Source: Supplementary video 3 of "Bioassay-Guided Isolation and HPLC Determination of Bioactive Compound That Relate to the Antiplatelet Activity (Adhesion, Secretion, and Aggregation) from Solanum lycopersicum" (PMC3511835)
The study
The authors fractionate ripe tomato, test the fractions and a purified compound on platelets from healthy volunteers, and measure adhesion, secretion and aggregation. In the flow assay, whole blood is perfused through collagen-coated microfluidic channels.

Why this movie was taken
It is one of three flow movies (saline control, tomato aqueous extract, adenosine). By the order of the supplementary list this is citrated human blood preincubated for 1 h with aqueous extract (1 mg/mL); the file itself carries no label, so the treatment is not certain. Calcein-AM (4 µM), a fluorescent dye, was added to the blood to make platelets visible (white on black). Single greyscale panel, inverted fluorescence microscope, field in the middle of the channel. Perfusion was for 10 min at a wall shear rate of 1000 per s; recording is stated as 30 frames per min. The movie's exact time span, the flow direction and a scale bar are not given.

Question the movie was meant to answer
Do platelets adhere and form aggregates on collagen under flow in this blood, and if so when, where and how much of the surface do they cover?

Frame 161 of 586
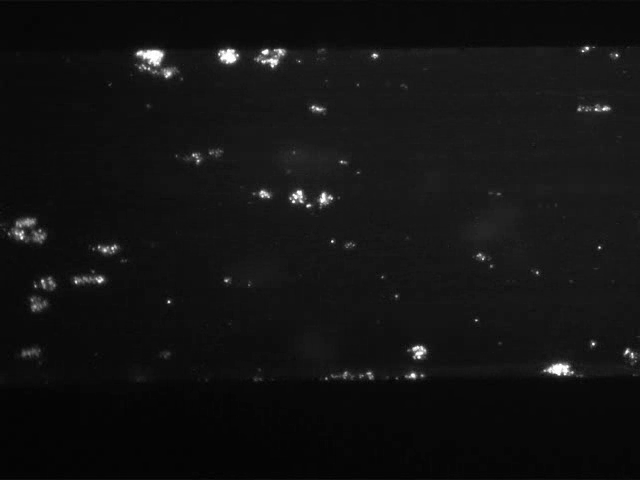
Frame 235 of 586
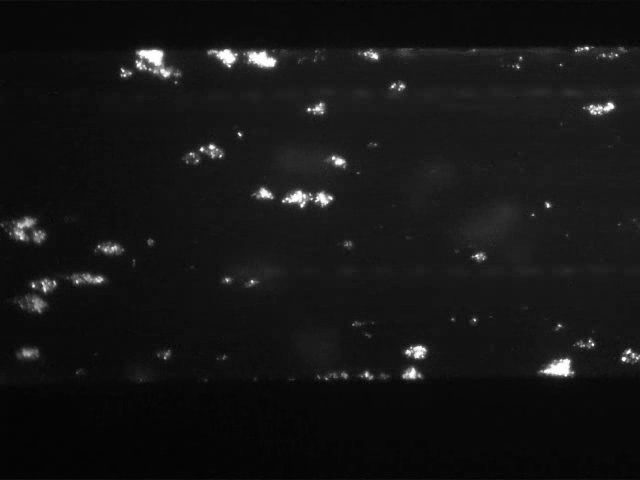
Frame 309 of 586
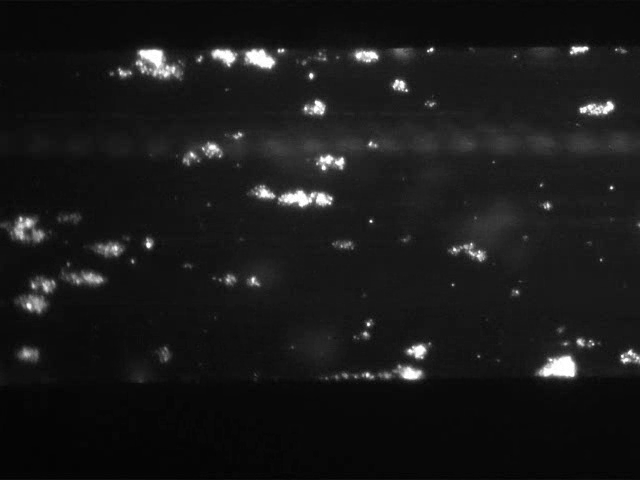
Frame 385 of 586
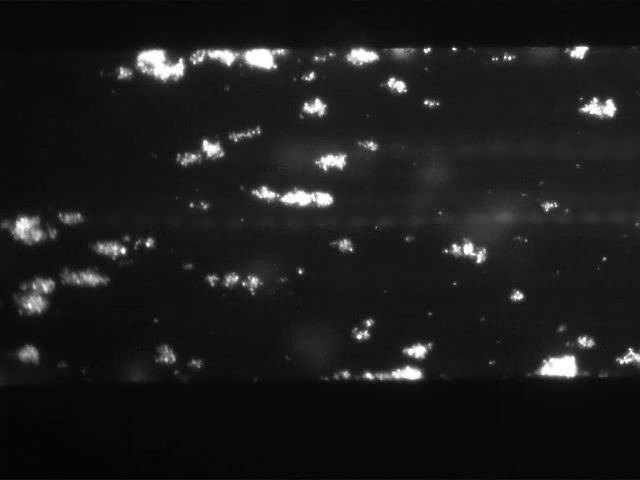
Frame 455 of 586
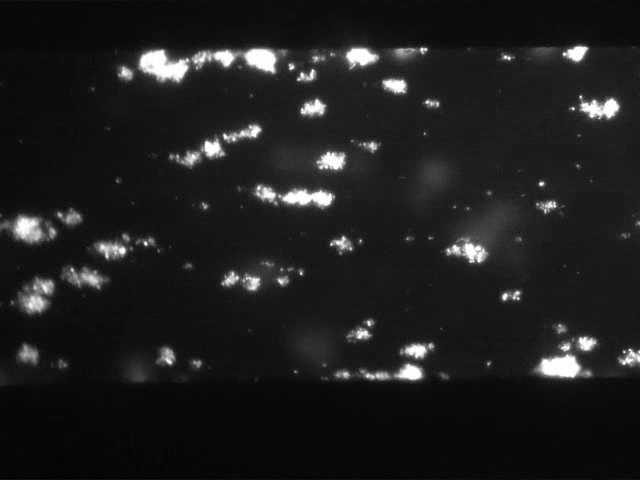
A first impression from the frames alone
A beaded, nearly single-file platelet chain grows oblique to flow and partly against the downstream bias. Seen: faint spots already lie along an oblique line at 100. A lone spot lands further along it at about 183 and holds. It gains a companion at 249, a short string at 309–332, and by 382 is a chain of regularly placed platelet-sized points. The chain thickens and meets the older groups on the same line by 455. The line is tilted roughly 15–20 degrees from the channel axis, and this addition is on the probable upstream side. Other oblique rows occur in both stretches, with both senses of tilt. Inference: flow-guided recruitment should align rows with flow, so a tilted single-file row suggests a guide on the surface, perhaps a collagen fibre bundle or a stretched VWF strand. That would separate two growth modes, flow-aligned spreading and tracking along a fibre.

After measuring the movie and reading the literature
Tilted platelet row fills an already sticky strip
In one place in one movie, a short tilted row of platelets filled in a strip where passing platelets had already been stopping and letting go, so the spot was probably sticky beforehand, but what made it sticky was not imaged and its tilt is not unusual.

What could not be tested comes first. No collagen or VWF was imaged, so a fibre can be neither shown nor excluded. Two tests that could have supported it did not: early arrests do not trace a tilted line, and they do not generally foretell later clumps.

Human blood flowing over collagen leaves platelets in scattered clumps. The first reader picked out a beaded row oblique to the channel. The row is real. One platelet-sized spot stops at frame 179 and stays; others join at about 254, 314, 324, 347 and 375, until about eight beads are resolved at 382 with a tilt of 15 degrees. Drift is small and the field changes only at 458. Of 98 slipping tracks, 86 move left, so flow runs right to left.

The description needs correcting. The founder ends near the middle, and later platelets land on both sides and between, so there is no tip growing against flow. Newcomers across the field settle upstream and downstream of older ones about equally. Even spacing belongs to one moment, and after about frame 365 the row is no longer single file. The longer line is three staggered clumps.

The informative part lies earlier. Before the founder arrived, this strip held a small aggregate that broke up around frame 66, then about a dozen platelets stopped there briefly and left. Nineteen arrests fall on the outline of the future row, against 1.7 for random placements. The site was picked after the fact and about half the arrests belong to that early aggregate, yet 12 against 2.7 expected remain without it. So this strip was probably sticky already.

That is as far as it goes. Of 12 sites where clumps formed late, 2 had a clear excess of early arrests, 4 had one arrest and 6 had none; without the row it is 9 against 4.7, P=0.051. The control gave 7 against 4.1, P=0.14. Early arrests lie about 5 degrees from flow, and the outline mirrored or turned from -16 to 14 degrees fits as well. Thirty per cent of random layouts hold an oblique triplet, and in control 12 of 28 elongated clumps are tilted. Residue from the early aggregate is a serious rival.

The source paper reports coverage and fluorescence; its Figure 3c montage matches this movie but rows are not discussed. That collagen fibres localise adhesion is known. What is left is the history of one site: a modest, unreplicated case of a known kind.

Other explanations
Location. 1. Residue (VWF, released proteins, membrane) left by the aggregate of frames 30-66, about 25%. For: an aggregate sat exactly there and broke up. Against: three beads were already side by side at frame 30, so the spot caught platelets before; earlier history is not visible. 2. Chance re-use of the spot, about 10%. For: 6 of 12 late sites had no early arrests, 4 only one. Against: 19 vs 1.7 here.
Kind of patch, within the 65% (all untested): collagen fibre about 30%; stretched VWF strand about 10% (slipping fits, but a stretched strand should lie along flow); scratch or debris about 10%; uneven coating about 15%.
Tilt. Chance placement plus spreading along flow, about 60%. For: 30% of random layouts give at least one oblique triplet and the field has one; in control 12 of 28 aggregates with elongation >2.5 tilt more than 10 deg. Against: the 14 deg piece is drawn by single beads with low scatter.
Display artefact (compression, drift, splice): under 3%; beads persist for tens to hundreds of frames.

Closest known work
NEAREST: PMC5347898 (opened): platelets adhere along Horm collagen fibres, and GPVI dimer clusters form along the fibre. Same: the fibre sets where adhesion occurs. Differs: clusters within single platelets with fibres imaged; here a multi-platelet row in whole-blood flow with no fibre image. Left as new: only the history of one site, repeated brief arrests before a stable row.
PMC3552855 (opened): platelets on type 1 fibrillar collagen under flow; notes heterogeneous fibre size and density, and a lag at high shear attributed to plasma protein (presumably VWF) adsorption. Differs: no per-site history in passages read.
PMC8614119 (opened): VWF binds collagen I fibres; VWF co-coating changes thrombus deposition.
PMC6600290 (opened): immobilised collagen fibres bind VWF and promote platelet adhesion; end-point parameters.
PMC2853564 (opened): more disaggregation on collagen at 1000 per s when P2Y12 is blocked or absent. Same: unstable aggregates in inhibited blood. Differs: no re-use of sites in passages read.
PMC7037340 and PMC4855633 (opened): assay variables; MMP-13-digested collagen. No oblique rows in passages read. All were read as passages only.

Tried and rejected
Oblique line already present in early arrests: not found. Long tracks on the row line (28, reached by few random lines): set aside because the line was chosen after seeing the row and many tracks are re-detections within one aggregate. Excess of oblique rows over chance: 1 observed, 0.37 expected, P=0.30. Arrests predict later sites in general: main movie 28 vs 6.3, P=0.0005, at cut 180; 11 vs 5.7, P=0.0495, at cut 130; mostly the chain, since 9 vs 4.7 without it, P=0.051; control 7 vs 4.1, P=0.14. Upstream growth bias: none. Rank correlation of x and y of early arrests: -0.34, P=0.14, so no firm tilt. The per-site table with onset in a check was not relied on: the early aggregate upset the onset estimate.

